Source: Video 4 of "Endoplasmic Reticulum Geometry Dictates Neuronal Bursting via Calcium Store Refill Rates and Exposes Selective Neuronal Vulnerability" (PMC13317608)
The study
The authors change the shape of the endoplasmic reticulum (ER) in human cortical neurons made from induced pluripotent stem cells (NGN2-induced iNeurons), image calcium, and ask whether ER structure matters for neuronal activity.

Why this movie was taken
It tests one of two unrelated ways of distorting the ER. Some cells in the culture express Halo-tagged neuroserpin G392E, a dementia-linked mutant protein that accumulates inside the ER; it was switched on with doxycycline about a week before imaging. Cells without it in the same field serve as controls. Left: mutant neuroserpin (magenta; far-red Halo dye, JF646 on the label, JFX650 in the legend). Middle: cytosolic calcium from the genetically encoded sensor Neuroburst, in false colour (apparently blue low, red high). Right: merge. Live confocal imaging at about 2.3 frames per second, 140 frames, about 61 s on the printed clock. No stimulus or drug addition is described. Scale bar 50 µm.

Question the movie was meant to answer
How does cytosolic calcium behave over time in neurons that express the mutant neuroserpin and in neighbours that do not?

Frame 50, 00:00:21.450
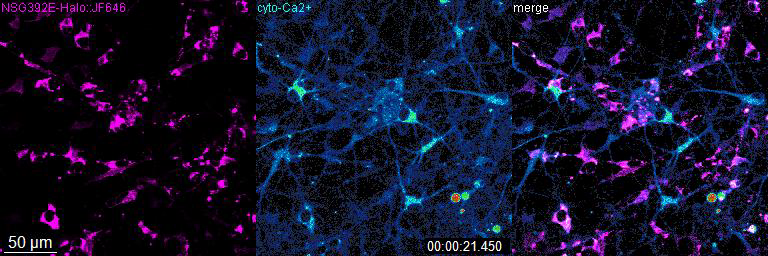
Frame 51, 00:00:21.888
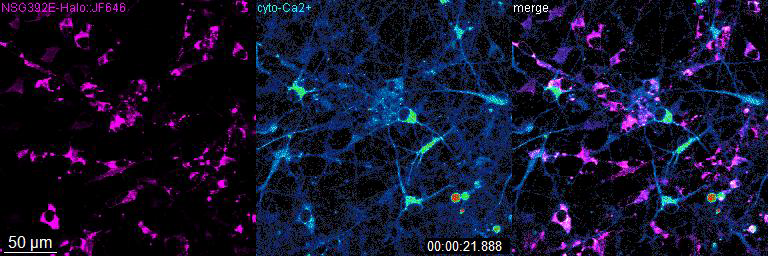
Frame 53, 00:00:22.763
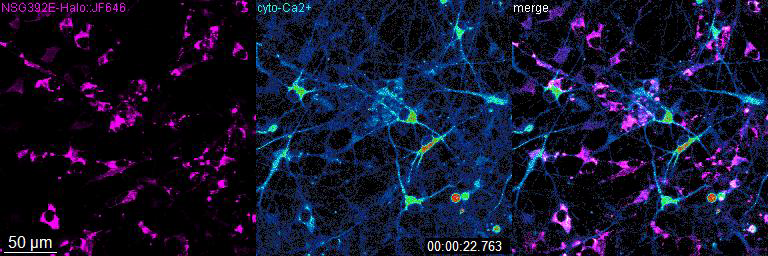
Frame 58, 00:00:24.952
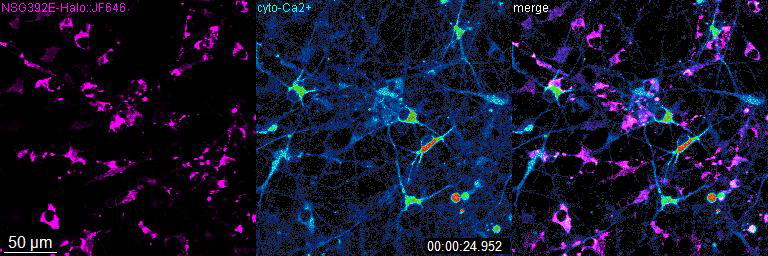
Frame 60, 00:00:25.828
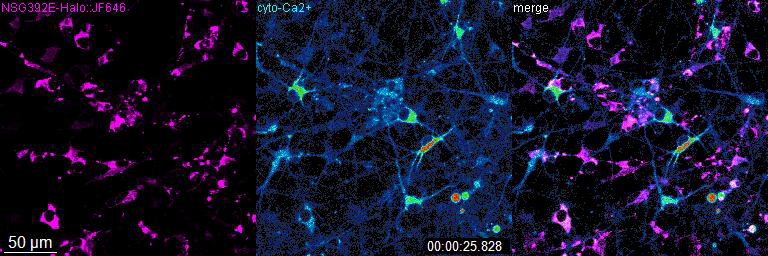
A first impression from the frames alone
Mutant-laden somata stay flat through two complete network bursts, although their resting sensor signal is not uniformly low. Seen: in both bursts (onsets at about 21.5 s and 45.5 s) neurons without visible mutant neuroserpin rise strongly, while the ring-shaped cell and other clearly loaded somata show no distinct transient. The ring-shaped cell's resting Neuroburst signal is similar to that of cells that respond. Inference: missing sensor is an unlikely explanation, so these cells may not fire, may receive no input, or may fire without a normal calcium rise. This is probably the central effect the movie was made to test. What remains unexplained is which step fails.

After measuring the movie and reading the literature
Neurons packed with mutant protein skip calcium bursts
While neighbouring neurons flash together with calcium about every 24 seconds, all 19 well-isolated objects filled with the dementia-linked protein in this one field stay flat; the paper reports this silence itself, and the movie does not show its cause.

These human neurons burst together about every 24 s. The question is whether cells that have filled their ER with mutant neuroserpin take part. In this field they show no burst, and the paper says so. Why they are silent cannot be tested here: there is no stimulation of mutant cells, no wild-type neuroserpin control and no sensor-free sample.

I converted the false colour back to approximate intensity. Neurons without visible mutant protein rose strongly in both complete bursts, for example the spindle cell by 72 and 77 on a rest of 82. The ring-shaped mutant cell, resting at 63, rose 0.8 and 0.5, less than the haze in empty parts of the field, about 2. Of 22 sizeable mutant objects, 19 lay away from responders, and 19 of 19 were flat; the other 3 rose less than their responding surroundings, as overlap would give. Some of these objects may be fragments rather than somata, and all come from one field. Drift, bleaching and repeated frames do not explain this. In Video 3 the one bright soma whose ER was distorted by RTN3a was also flat: +1.3 beside +64.

Two results narrow the claim. First, silence is not exclusive: 6 of 12 mutant-poor bodies at matched brightness were flat too, against 25 of 27 mutant-rich ones. Second, resting brightness does not certify sensor. Inside loaded cells the calcium channel mirrors the mutant channel (fine-scale correlation 0.72; ring cell 0.91), with a similar slope in 28 objects. Crosstalk, autofluorescence or trapped sensor could do this; so could shared cell shape. If I subtract a moderate assumed crosstalk, 12 of 22 objects remain informative and 11 fall below the predicted burst; with a strong one, 5 of 5 do. The ring cell is silent in each case. Separated detection bands and the weak dependence on mutant brightness in Video 3 argue against simple crosstalk.

My best reading, about 70%, is a real loss of the calcium burst in loaded neurons; poor sensor readout is the main rival, about 20%.

The source paper reports this in section 2.2, the Video 4 legend and Fig 2E-G, which uses this same field and boxes the ring cell. Its explanation, slow refill of ER stores, rests on other experiments: refill in 4 mutant cells and declining evoked bursts in RTN3a cells. I found no earlier report of bursting in neurons loaded with this mutant. The finding is confirmed but is the paper's own headline; only the sensor caveat and the counts are added.

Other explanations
1. Low or absent sensor, with resting signal from dye crosstalk, inclusion autofluorescence or trapped sensor: about 20% as main cause. For: the mirror-like match; under strong crosstalk only 5 of 22 objects stay informative. Against: shared cell shape could give part of the match; detection bands 578-621 and 691-845 nm are well apart; in Video 3 the calcium signal differs little between the two brightest mutant bins (medians 48 and 51), although fine-scale correlation there is still 0.49; just below the ring cell calcium signal persists (about 50) where displayed mutant signal is near zero, though the display floor may hide weak mutant signal.
2. Sick, dying or immature cells, or lost synaptic input: about 10%. For: fragmented mutant objects and silent mutant-poor bodies (6 of 12). Against: unchanged viability reported. Not testable here.
3. Overexpression or Halo effect rather than the mutation: not excluded by the movie, and compatible with real silence. Neuronal burst controls are uninfected cells; the Halo-Sec61b activity control I found is in muscle; I found no wild-type neuroserpin control.
4. Saturation, drift, bleaching, repeated frames: <2%. Frame differences never zero, mutant channel stable 17.91 vs 17.93, loaded objects mid-scale.

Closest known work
Nearest: PMC13317608 (opened; the source): same field, same cells, same conclusion. Left as new: only the 19-of-19 count, the silent mutant-poor bodies and the sensor/crosstalk caveat.
PMC6872872 (opened in passages): mutant alpha-1-antitrypsin in CHO cells left basal calcium, thapsigargin release and SOCE unchanged; cites a PC12 FENIB model with increased thapsigargin-evoked release (Davies 2009, not opened). Related serpin, no neuronal bursts.
PMC8062559 (opened in passages): extracellular G392E neuroserpin not synaptotoxic to hippocampal neurons; same protein, applied from outside, no burst imaging in the passages read.
PMC5102109 (opened in passages): Z-alpha-1-antitrypsin inclusions from a fragmented ER still exchange contents by vesicular transport; names FENIB as untested; no neuronal activity.
PMC9304071 (abstract only): mitochondrial changes and NFkB activation in neurons with G392E.

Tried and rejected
Hidden small bursts: not found in 19 of 19 isolated objects. Loaded cells that burst: the 3 of 22 objects rising above haze all rise less than their surroundings. Silence unique to mutant cells: rejected, 6 of 12 mutant-poor bodies are also flat. Absent sensor as a full explanation for the ring cell: disfavoured, silent at all three crosstalk levels tried. Sensor readout just outside the ring cell's mutant area: inconclusive (30 px, +2.7 +/- 0.7 against +1.7 locally). Ring-cell tail, re-read without my mask: mutant signal falls to near zero at y=230 while calcium signal stays 30-60; single-pixel rises too noisy to use. Proof of crosstalk: not reached, as cell shape could mimic it and no single-label movie is listed.

